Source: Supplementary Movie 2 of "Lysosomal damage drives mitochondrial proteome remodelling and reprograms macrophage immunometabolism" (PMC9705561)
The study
The authors use macrophages differentiated from human induced pluripotent stem cells (iPSDM), and mice, to ask whether limited damage to lysosomes affects nearby organelles, in particular mitochondria. Part of the work follows contacts between mitochondria and lysosomes in living cells.

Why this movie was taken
It is one of a pair used to follow mitochondria-lysosome contacts; this one follows a lysosome the authors class as large, its companion a small one. The cells are untransfected iPSDM, and no damaging agent is mentioned for this movie. Magenta is iABP, a probe of cathepsin activity used to mark lysosomes; green is MitoTracker Green, marking mitochondria. Single panel, live super-resolution (iSIM) imaging. A yellow circle, visible in the first frame but not the last, marks the region of interest. Frames are 20 s apart, 20 frames in all; no clock is printed. Scale bar 5 µm.

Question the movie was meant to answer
How do mitochondria and the lysosome in the marked region behave relative to each other over time, and do they touch, and if so for how long?

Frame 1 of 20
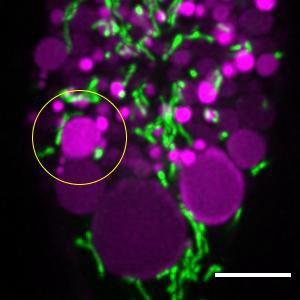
This human macrophage is packed with digestive compartments, and its mitochondria thread through the cytoplasm left between them. iABP binds active cathepsins, so its signal marks lysosomes holding working proteases. These range from intense bodies under 1 µm to dim vacuoles over 6 µm across, where the enzyme is probably diluted in a large fluid volume, as expected in a cell that constantly engulfs material and fuses and divides its lysosomes. MitoTracker Green shows mitochondria as short rods and small branched clusters, some bent along the vacuole surfaces.

In other cells, the two organelles form tethered contacts, regulated by Rab7, that last from seconds to minutes (on average about 88 s in human neurons [PMC7985376]) and can influence mitochondrial fission and the exchange of lipids and ions. The movie asks whether such contacts form at one large lysosome and how long they hold.

That lysosome, about 2.7 µm wide, is evenly filled with active cathepsin, with no sign of leakage. A mitochondrial rod already lies along its flank facing the cell edge, and a compact mitochondrion sits against its opposite, lower side. Small cathepsin-rich lysosomes also abut it, perhaps docked for fusion. One frame cannot separate tethering from crowding, and membranes that look touching may still lie beyond tether range; persistence through movement would favour a real contact.

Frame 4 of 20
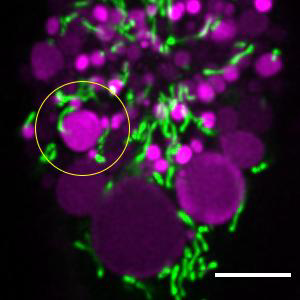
Over these 60 s the large lysosome keeps one mitochondrial partner while its other neighbours shift. The mitochondrion on the flank facing the cell edge stays apposed in every frame, bending further over the lysosome's upper shoulder, and the pair remains together as the lysosome drifts roughly 0.5 µm. Following both the curve and the drift fits a tether better than chance crowding, though shared cytoplasmic flow could also carry them together.

The compact mitochondrion on the lower side behaves differently: it touches at first, then lies slightly away with a small cathepsin-rich lysosome between them. A thin mitochondrial strand appears above it along that flank, either extending or entering the focal plane.

Small lysosomes still abut the large one, but its size and cathepsin signal hold steady, so no fusion or leakage is evident. Elsewhere, mitochondria and small lysosomes rearrange between frames, probably through motor-driven transport, while the biggest vacuoles barely move; against that traffic, the lasting flank contact stands out.

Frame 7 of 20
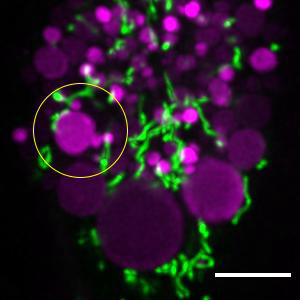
The large lysosome keeps its flank partner through 120 s, in every frame, although the mitochondrion changes shape. A knobbly loop has formed at the partner's end above the upper shoulder by 80 s, while the rest still follows the flank facing the cell edge as an arc of about 1.6–2.0 µm. The contact therefore covers less membrane than the roughly 2.5 µm of 20–40 s, but it is not lost. The mitochondrion may have curled at one end or partly left the focal plane; no separated fragments show fission.

The pair drifts a further 0.4 µm or so toward the cell edge, but a ring-shaped mitochondrion that does not touch the lysosome drifts similarly. Shared cytoplasmic flow is therefore likely, which weakens my earlier use of drift as evidence for a tether.

On the opposite flank, the thin strand and compact mitochondrion now look like one continuous mitochondrion. It moves away, opening a gap of roughly 0.7 µm, while its upper tip meets a bright small lysosome. Another, dimmer small lysosome presses closely against the large one, probably docked; fusion is unproven. The large lysosome dims by about a fifth but stays evenly filled, and the neighbouring vacuoles dim too, which points to a focus or brightness change rather than leakage.

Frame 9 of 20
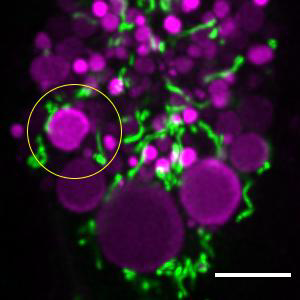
The large lysosome keeps its mitochondrial partner to about 160 s, so this apposition is long beside the changing contacts around it. The mitochondrion lies along the flank facing the cell edge in both frames and lengthens against it, from about 1.7 to 2.4 µm, while its knobbly end sits on the upper shoulder and partly projects away. Growing apposition argues that the earlier shortening was not the start of a release; the mitochondrion probably flexes or moves through the focal plane. A tether at part of its length would allow this, though crowding remains possible.

On the opposite flank, the small lysosomes change places. After 20 s a bright one abuts the large lysosome, probably the one that had met the strand's tip, with a dimmer one beside the strand. By 40 s the docking site is empty and a bright small lysosome lies about 1 µm away, beyond the strand. If it is the same organelle, it docked briefly and left without fusing; the strand itself remains separated from the large lysosome. The large lysosome's brighter cathepsin signal does not establish fusion, since neighbouring vacuoles also brighten, suggesting a focus change. This recovery also argues against the earlier dimming being leakage.

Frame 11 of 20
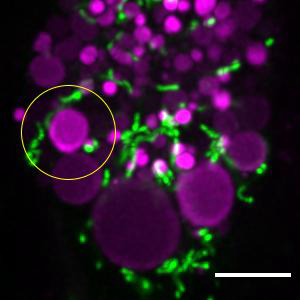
The large lysosome gains mitochondrial neighbours on both sides, and its long-standing partner then dims. At 180 s the mitochondrion still curves along the flank facing the cell edge and over the upper shoulder, apposed over about 2.6 µm. The ring-shaped mitochondrion nearby now sends a beaded arm up to the same flank, so that the two signals meet. By 200 s this arm lies slightly away and the arc is faint, but the faint part still follows the lysosome and runs into the brighter mitochondrion above, about half a micrometre from the surface. The partner may be peeling off from above or slipping out of focus; one frame does not prove release.

On the inner lower side, the compact mitochondrion that had separated moves back within 20 s and still abuts the lysosome at 200 s, its thin strand no longer visible. Its signal now overlaps a small cathepsin-positive body, perhaps a lysosome it curls around or one stacked above or below it; this does not show mitophagy. Separation and renewed approach show that this association is reversible, though crowding could cause both. The large lysosome keeps its size and cathepsin-filled interior throughout.

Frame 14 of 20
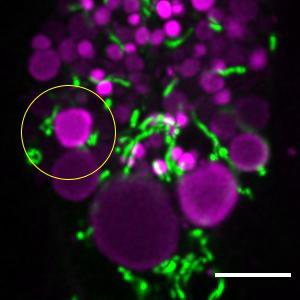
The large lysosome is now flanked by mitochondria on two sides in every frame, but the steadier contact is on the inner lower side. Since returning at 180 s, the compact mitochondrion has stayed against or very near the lysosome through 260 s. It elongates along the surface at 240 s, then becomes compact again as the lysosome shifts about 0.3 µm inward. Roughly 80 s of close association fits a flexible tether, though crowding remains possible. The overlapping cathepsin-positive body is gone by 220 s, favouring chance stacking over engulfment.

Toward the cell edge, a small bright mitochondrial body sits against the flank at 220 s. By 240 s it is branched and joined to a mitochondrion that passes above the lysosome, and at 260 s a branched strand still touches the middle of that flank. The dimming at 200 s was therefore not lasting abandonment of that side, but the partner's identity is uncertain: this body may be the old arc or the tip of the arm that the ring mitochondrion had extended, since the ring is now separate again.

The lysosome looks slightly angular, perhaps pressed by neighbours, and a little narrower, from about 2.7 to 2.5 µm, which a change of optical section could cause. It stays filled with active cathepsin.

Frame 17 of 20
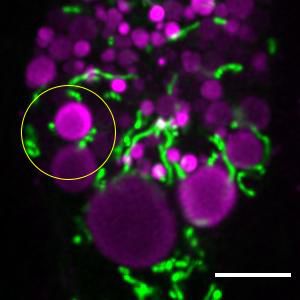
The large lysosome keeps its inner lower mitochondrial partner through 320 s, extending this close association to about 140 s, while the mitochondria toward the cell edge rearrange. The inner partner stretches along the lysosome surface at 280–300 s, then appears as a beaded chain by 320 s. Beading may mean constriction, and in other cells lysosome contacts can mark fission sites, but a twisted mitochondrion crossing the focal plane would look similar, so division is unproven.

On the flank facing the cell edge, a curved mitochondrion is clear at 280 s. By 300 s a short body remains there, and a separate rod lies above the lysosome, close to its top by 320 s. These may be pieces of the arc, its ends with the middle out of focus, or a newcomer.

The lysosome rounds up again, supporting temporary squeezing by neighbours. Its roughly 0.4 µm drift is shared by the vacuole below, so flow or crowding may still explain part of the persistence.

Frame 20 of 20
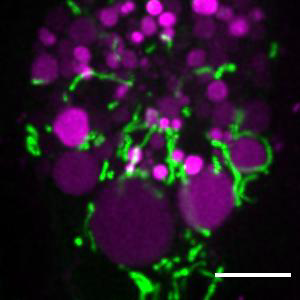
The large lysosome ends the movie still held against its inner lower mitochondrion, extending this close association to about 200 s. The partner spreads along the surface at 340 s, bunches tightly against it at 360 s, then at 380 s keeps one part apposed while a dimmer lobe projects away. Contact at one part while the rest moves fits a local tether. The beads of 320 s had merged again by 360 s, weakening the case for fission then; the renewed beading is equally unproven as division.

The flank facing the cell edge is now free. No mitochondrion is visible against it at 340 s, for the first time in the movie, and the small body seen there at 360–380 s lies about 0.2 µm off the surface. The rod near the top is also gone by 340 s, perhaps joining the folded mitochondrion above or leaving focus.

The lysosome's cathepsin signal jumps by at least a quarter at 340 s and falls back by 380 s. Neighbouring vacuoles rise less, and no small lysosome is seen to fuse, so a focus change is likelier than new enzyme. The lysosome drifts about 0.4 µm with the vacuole below and becomes angular again, so crowding persists. Associations here therefore last minutes, this one with no observed end, though molecular tethering lies below this resolution.

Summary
This macrophage holds cathepsin-active lysosomes from small, intense bodies to dim, probably dilute vacuoles, with motile mitochondria threading between them. The large lysosome stays filled with active cathepsin for all 380 s, without obvious leakage, while its outline narrows from about 2.7 to 2.4 µm and its neighbours rearrange. From 0 to 180 s a mitochondrion follows its flank facing the cell edge, apposed over about 2.5 µm early, 1.6–2.0 µm at 60–140 s and 2.6 µm at 180 s, when an arm of a nearby ring-shaped mitochondrion reaches the same flank. The arc is faint at 200 s, but some mitochondrion, of uncertain identity, still touches that flank until 320 s; none does at 340 s. The compact mitochondrion on the inner lower side touches at 0 s, lies about 0.7 µm away by 120 s, returns at 180 s and stays against or very near the lysosome to the end, spreading, bunching and beading. Small lysosomes come and go without proven fusion. Shared drift with neighbours and changes between round and angular outlines show that flow and crowding also shape these encounters.

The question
The movie answers this partly. At this resolution, mitochondria do touch the large lysosome, and for minutes. One flank mitochondrion is followed for about 180 s (frames 1–10), a minimum because it was present at the start; with later, less certain partners, that flank is occupied in every frame to 320 s (frame 17) and empty in frame 18, the last that carries the marking circle. The inner lower mitochondrion is present in frame 1, separated in frame 7, and lies within about 0.2 µm in every frame from 10 to 20, at least 200 s with no observed end. These times exceed the roughly 88 s average reported in human neurons [PMC7985376], though that study sampled every 2 s. Separation and return show contact is reversible, and one part staying apposed while another moves fits a tether. In the companion movie, a lysosome of about 0.5 µm sits at a mitochondrial tip from 0 to about 100 s and is gone from it at 120 s; one example of each size cannot establish a size effect. Continuous contact between frames, partner identity, movement through focus and true tether-range distance remain unresolved.

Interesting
First, from 280 s to the end a long mitochondrion curves around much of another vacuole, where only shorter or fainter pieces were seen earlier. Wrapping could enlarge the area for lipid or calcium exchange, or simply follow a curved obstacle. The geometry is fairly certain, its function is not; volumetric imaging with a split-protein contact reporter, with and without Rab7 activity, would test it.

Second, the vacuoles look smaller together: the largest goes from about 6.5 to 5.7 µm across, its brighter neighbour from about 4.5 to 3.9 µm, and the large lysosome by a similar tenth or so, while the dim vacuoles' cathepsin signal rises late. Fluid loss could shrink and concentrate them, but a shared focus or brightness change is equally plausible, so confidence is low. Z-stacks with a membrane marker and PIKfyve inhibition would help.

Third, a ring-shaped mitochondrion near the cell edge is visible in most frames from 40 to 280 s. Uncoupled mitochondria can look like rings while really being indented spheroids [PMC5762872], but this one extends an arm at 160–200 s and draws it back or loses it from focus, which suits a looped tubule better. The shape is clear, its meaning uncertain; membrane-potential imaging and lower light dose would distinguish these.

